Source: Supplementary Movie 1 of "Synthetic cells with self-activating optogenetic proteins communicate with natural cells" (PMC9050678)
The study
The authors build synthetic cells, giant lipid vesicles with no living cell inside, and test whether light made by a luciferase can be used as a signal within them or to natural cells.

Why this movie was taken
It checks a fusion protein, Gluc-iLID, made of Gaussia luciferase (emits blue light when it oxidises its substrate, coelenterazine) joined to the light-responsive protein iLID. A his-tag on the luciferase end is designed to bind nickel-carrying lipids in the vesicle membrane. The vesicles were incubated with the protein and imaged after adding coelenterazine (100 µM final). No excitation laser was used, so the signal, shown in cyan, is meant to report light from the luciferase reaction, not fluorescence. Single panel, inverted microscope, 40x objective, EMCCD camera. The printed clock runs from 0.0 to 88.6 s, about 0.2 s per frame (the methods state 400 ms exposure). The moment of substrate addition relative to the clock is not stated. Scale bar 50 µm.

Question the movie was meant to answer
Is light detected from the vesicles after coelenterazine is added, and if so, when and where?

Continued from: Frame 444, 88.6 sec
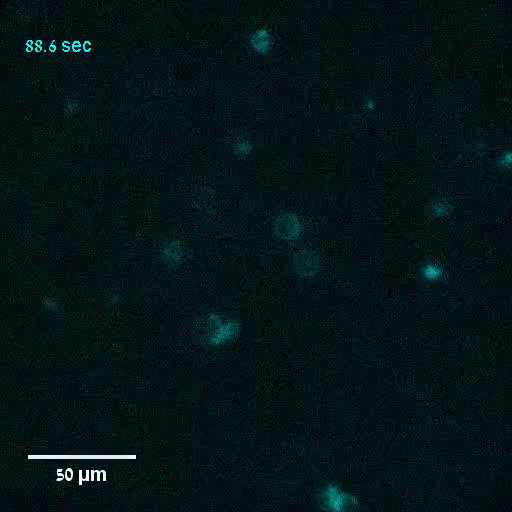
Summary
Gluc-iLID is designed to bind nickel lipids through its his-tag, placing a luciferase and a light receiver together on a synthetic cell's membrane. The luciferase oxidises coelenterazine with oxygen and emits blue light, so vesicles with no active reaction stay dark. At 0.0–0.6 s no vesicle emits detectably, although the whole field brightens faintly and evenly. By 0.8–1.0 s light appears at vesicles and aggregates across the field, probably as mixing flow delivers substrate. Membrane rims are clear by 1.4 s, and output peaks at about 3 s. Decline starts soon after 4 s; the central pair passes half of its peak at 7.0 s and bottoms at about 14 s, a little under one fifth of the peak. All measured settled bodies then brighten again: the pair doubles by about 47 s, still only a third of its first peak, then sinks slowly to about two thirds of that second maximum by 88.6 s. Gaussia luciferase inactivation during turnover may contribute to the flash decay, but irreversible inactivation alone cannot explain a recovery; changing coelenterazine supply, fresh enzyme binding or reversible inhibition must add to it. The current turns in the first seconds and weakens while the light recovers.

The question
Yes: vesicles give light, and the movie answers when and where only partly. The 0.0 and 0.6 s frames show no sources, 0.8 s shows faint patches and 1.0 s distinct vesicles. Rims at 1.4–3.4 s place the strongest emission at the membrane, above a faint, even field. Emission peaks at about 3 s, falls until about 14 s, partly recovers and remains at 88.6 s. Because the time of substrate addition is not stated, the true delay is unknown, and the stated 400 ms exposure does not fit a 0.2 s step, so absolute rates depend on trusting the printed clock. Without a laser, chemiluminescence is the natural reading, but no control omits substrate, enzyme or nickel lipid. The movie therefore supports his-tag capture without proving it. It does not test iLID activation, which the paper's second movie addresses by following an sspB partner on a vesicle after coelenterazine.

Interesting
1. Light falls within seconds, recovers about twofold between roughly 14 and 47 s, then declines slowly. The bright settled body does not change in width and the background falls during the recovery, so neither focus nor recording gain explains it. In other work Gaussia luciferase is inactivated by its reaction and not restored by new substrate (PMC7324543), yet responds very steeply to coelenterazine concentration (PMC3387026). A concentrated front of substrate that passes, thins and then evens out could give dip and recovery. I am confident of the phases and have low confidence in the cause. Premixed substrate at fixed concentration, then fresh substrate or fresh enzyme at the trough, would separate them.

2. Neighbouring vesicles differ strongly in output, and clustered small vesicles outshine the large membrane they touch (2.4 s). They may carry more nickel lipid or enzyme, although overlapping membranes and focus contribute. I am moderately confident that loading differs. Labelled lipid and labelled enzyme, imaged confocally, would give enzyme per membrane area.

3. The field between vesicles brightens evenly before any vesicle appears (0.0–0.6 s), then sinks slowly without the vesicles' rapid decay and recovery. Unbound enzyme or vesicles far out of focus could cause this, but so could stray light or the recording, since this level also flickers late in the movie. My confidence that it is luciferase light is low. Washing away unbound enzyme, and adding substrate to a sample without enzyme, would test it.

